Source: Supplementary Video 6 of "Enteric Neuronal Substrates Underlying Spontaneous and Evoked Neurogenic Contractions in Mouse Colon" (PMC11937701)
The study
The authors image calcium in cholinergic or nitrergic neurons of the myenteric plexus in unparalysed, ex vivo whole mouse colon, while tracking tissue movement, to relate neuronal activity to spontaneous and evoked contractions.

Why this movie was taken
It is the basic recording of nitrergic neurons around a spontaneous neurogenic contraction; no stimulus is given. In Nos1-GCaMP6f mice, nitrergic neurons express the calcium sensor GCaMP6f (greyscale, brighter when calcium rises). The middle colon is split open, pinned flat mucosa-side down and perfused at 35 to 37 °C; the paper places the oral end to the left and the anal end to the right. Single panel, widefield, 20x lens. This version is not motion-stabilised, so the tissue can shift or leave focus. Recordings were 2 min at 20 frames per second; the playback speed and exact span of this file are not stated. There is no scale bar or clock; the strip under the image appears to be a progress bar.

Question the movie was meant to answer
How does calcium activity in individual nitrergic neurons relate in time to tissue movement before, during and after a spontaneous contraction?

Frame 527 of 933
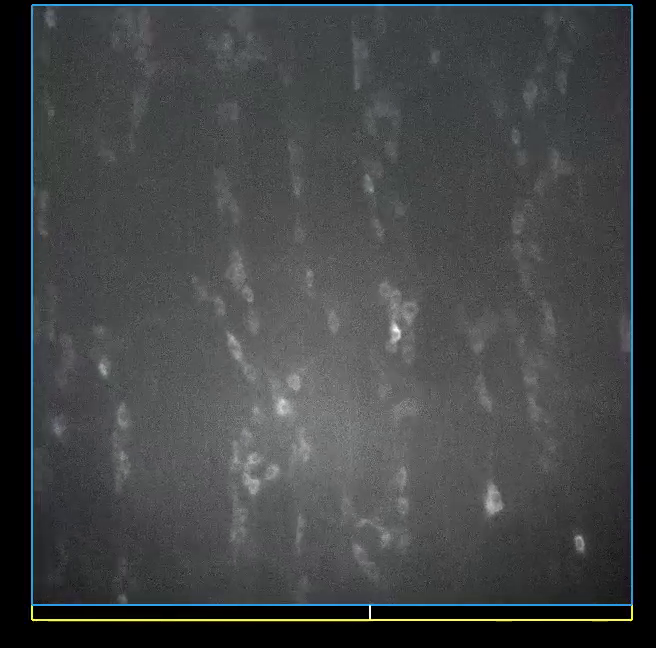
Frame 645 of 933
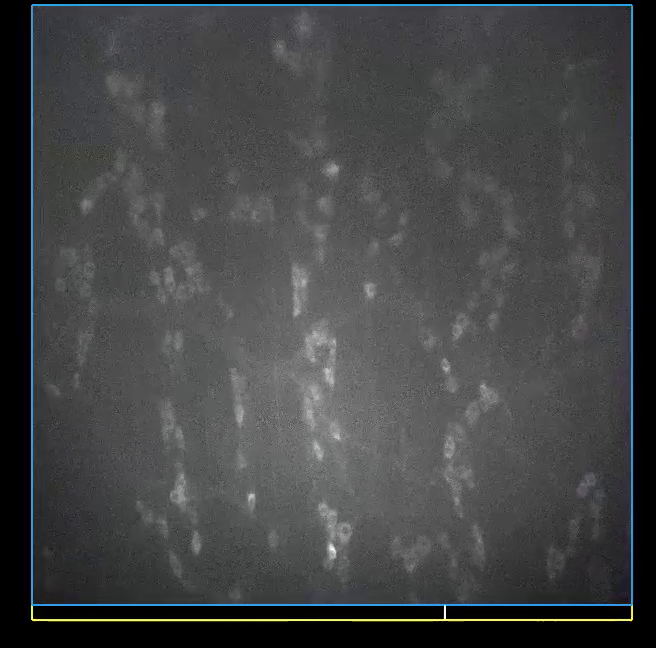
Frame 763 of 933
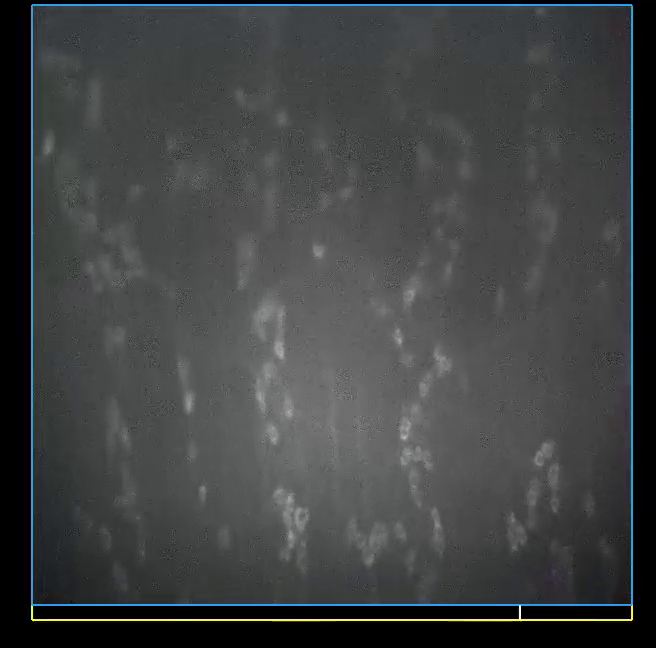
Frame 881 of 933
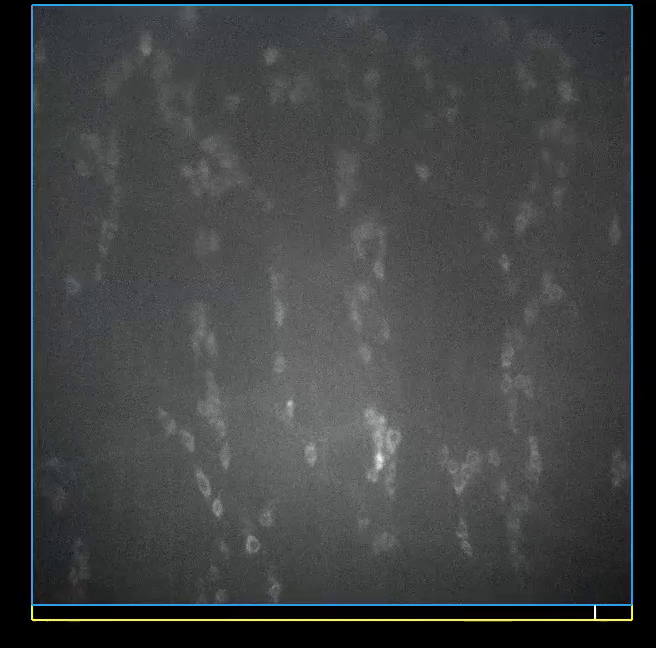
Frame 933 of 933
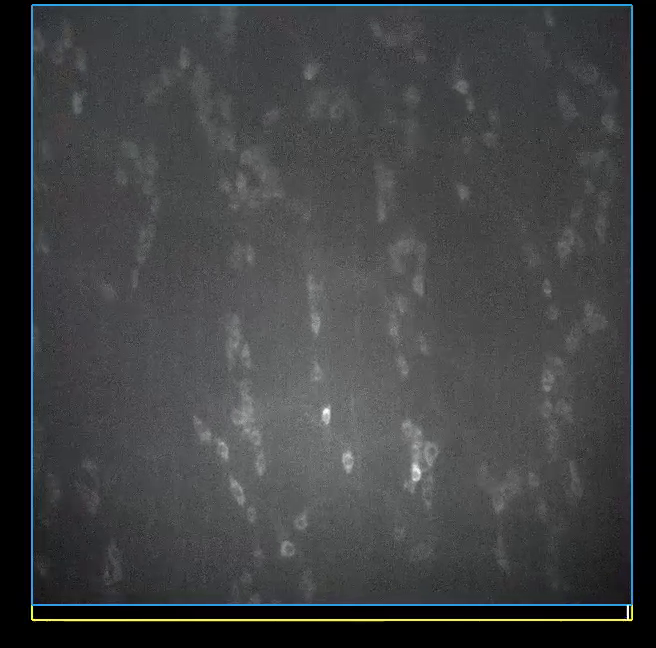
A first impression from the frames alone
Large later movement and strain do not recruit the nitrergic group. Seen: after the event the sheet shifts around the gut by about a third of the field (527-645), then lengthens circumferentially by roughly 8-11% (645-763), more than the 4-5% local narrowing during recruitment. Only scattered single cells fire. This acts as an internal control: displacement or strain of that size is not sufficient to recruit the group, so the recruitment at 319-353 probably needed synaptic drive. A refractory network, strain of a different sign or rate, or absent muscle tension could also explain it.

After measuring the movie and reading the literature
Gut-wall movement alone did not recruit nitrergic neurons
After a spontaneous colon contraction the tissue slides and re-lengthens a lot while few of its nitrergic neurons fire, but that late stretch is slow, only recovers lost length and comes when the network is nearly silent, so it is a weak test of whether movement drives these cells; an earlier squeeze in a sister movie is a better one.

Do nitrergic neurons switch on during a colonic contraction because the wall deforms, or because the circuit tells them to? The reader proposed that large movements afterwards, which fail to recruit the group, serve as an internal control. No file here blocks synapses, muscle or movement, so cause stays untested.

The movement is real: a 221 px circumferential slide (37% of the field) over 527-645, then 8-10.5% lengthening over 645-763. The quiet is real too. In equal windows, 54 of 58 visible cells fire during recruitment, 62% of them together; 0 of 39-51 fire in each window of 593-736. About 60% of recruited cells are then out of view, but the 37 that stay in field are also dim. The quiet is not total: 10 of those 37 fire at least once late.

As a control the window is weak. The lengthening only undoes a shortening; the wall is still about 7% short at 763. Recruitment involved more deformation than the reader thought, about 8% longitudinal shortening and 4-6% circumferential swings, at 0.35-0.40 %/frame against 0.23 or less later. And the whole network is hushed, as Fig 8A also shows, so strain-insensitivity cannot be told from suppression.

Two other stretches test the idea better. Here, 449-497 holds a 10-11% shortening and re-lengthening at mostly matched rates; 20 of 73 cells fire, at most 12% together. In mmc8, before any contraction, the sheet shortens about 8% longitudinally with 19 of 84 cells active, at most 6% together. The remote oral brush then recruits 67 of 90 cells, 52% together, with little local strain. The paper reports that response is hexamethonium-sensitive.

Against this: the mmc8 squeeze is about half as fast as the contraction's and its playback rate is unknown; one direct fit put -2.7% circumferential strain in the brush window; brush and contraction recruitment differ; and in mmc9, as here, contraction recruitment coincides with movement (36 of 48 cells). A contribution from active tension remains open: some enteric neurons need raised muscle tone to respond to stretch, and 16 of 69 mechanosensitive mouse neurons were NOS+.

Little is new. Fig 8B overlays the movement on nine neurons through the later displacement. Firing of another enteric class during motor complexes already persists at fixed length under paralysis. What remains is the strain measurement and the two-way dissociation in one movie. Observation confirmed; inference partly supported. The decisive test is imposed strain at contraction speed in the quiet period before a contraction; paralysis is confounded because it depresses these neurons.

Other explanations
1. Refractory or suppressed network after contraction. For: 0 events in 39-51 cells over 593-736; Fig 8A 'just after' traces near flat. Against: cannot explain the pre-contraction mmc8 squeeze. 50% that it is a large part of why the reader's late window is silent; compatible with the main explanation.
2. Neurons respond to active muscle tension or compression, not passive strain. For: the review says some cells need raised muscle tone; no tension record here. Against: the mmc8 brush response came with little movement, though tension was not measured. 30% for some contribution during contraction.
3. Rate or sign threshold. For: late rates are about half or less of recruitment, and so is the mmc8 squeeze. Against: 449-497 matches rate with both signs, though activity was still settling. 20%.
4. Field exit, vignetting or defocus. For: about 60% of recruited cells out of view at 691-763. Against: the always-visible cells are also dim and sharpness at 763-801 (0.62-0.58) is no worse than at the peak (0.55). 5% as full explanation.

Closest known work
Nearest: PMC7418536 (opened): mouse colon viscerofugal bursts during motor complexes persist at fixed length and under nicardipine, so do not encode mechanical activity. Same principle, stronger test; different neuron class, not nitrergic imaging. Left as new: measured strain against nitrergic calcium in unparalysed tissue.
PMC11937701 (opened): same data; movement overlaid on nitrergic calcium, quiet plotted; no strain analysis seen.
PMC4639702 (opened): nNOS-GCaMP3 cells fall silent or fire long trains at onset of a spontaneous motor complex; no strain control.
PMC3388088 (opened): deforming mouse ganglia excites some neurons; 16 of 69 mechanosensitive neurons were NOS+ (apparently colon). Speaks against calling nitrergic neurons strain-blind.
PMC4602087 (opened): review; tone dependence, compression versus tension, adaptation.
PMC8355373 (abstract only): long-range synchronised firing underlies propulsion.

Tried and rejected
Field exit as the whole cause: rejected by the 37 always-visible cells. Chain drift as the source of the strain: rejected by direct fits. Tracking error behind the mmc8 squeeze: rejected by direct fit, an independent row-profile fit (r 0.97-0.98) and visible row spacing. 'Complete silence' late: rejected, since 10/37 always-visible cells fire at least once. Defocus: not worse than at the peak. Seconds were not assigned: no clock.

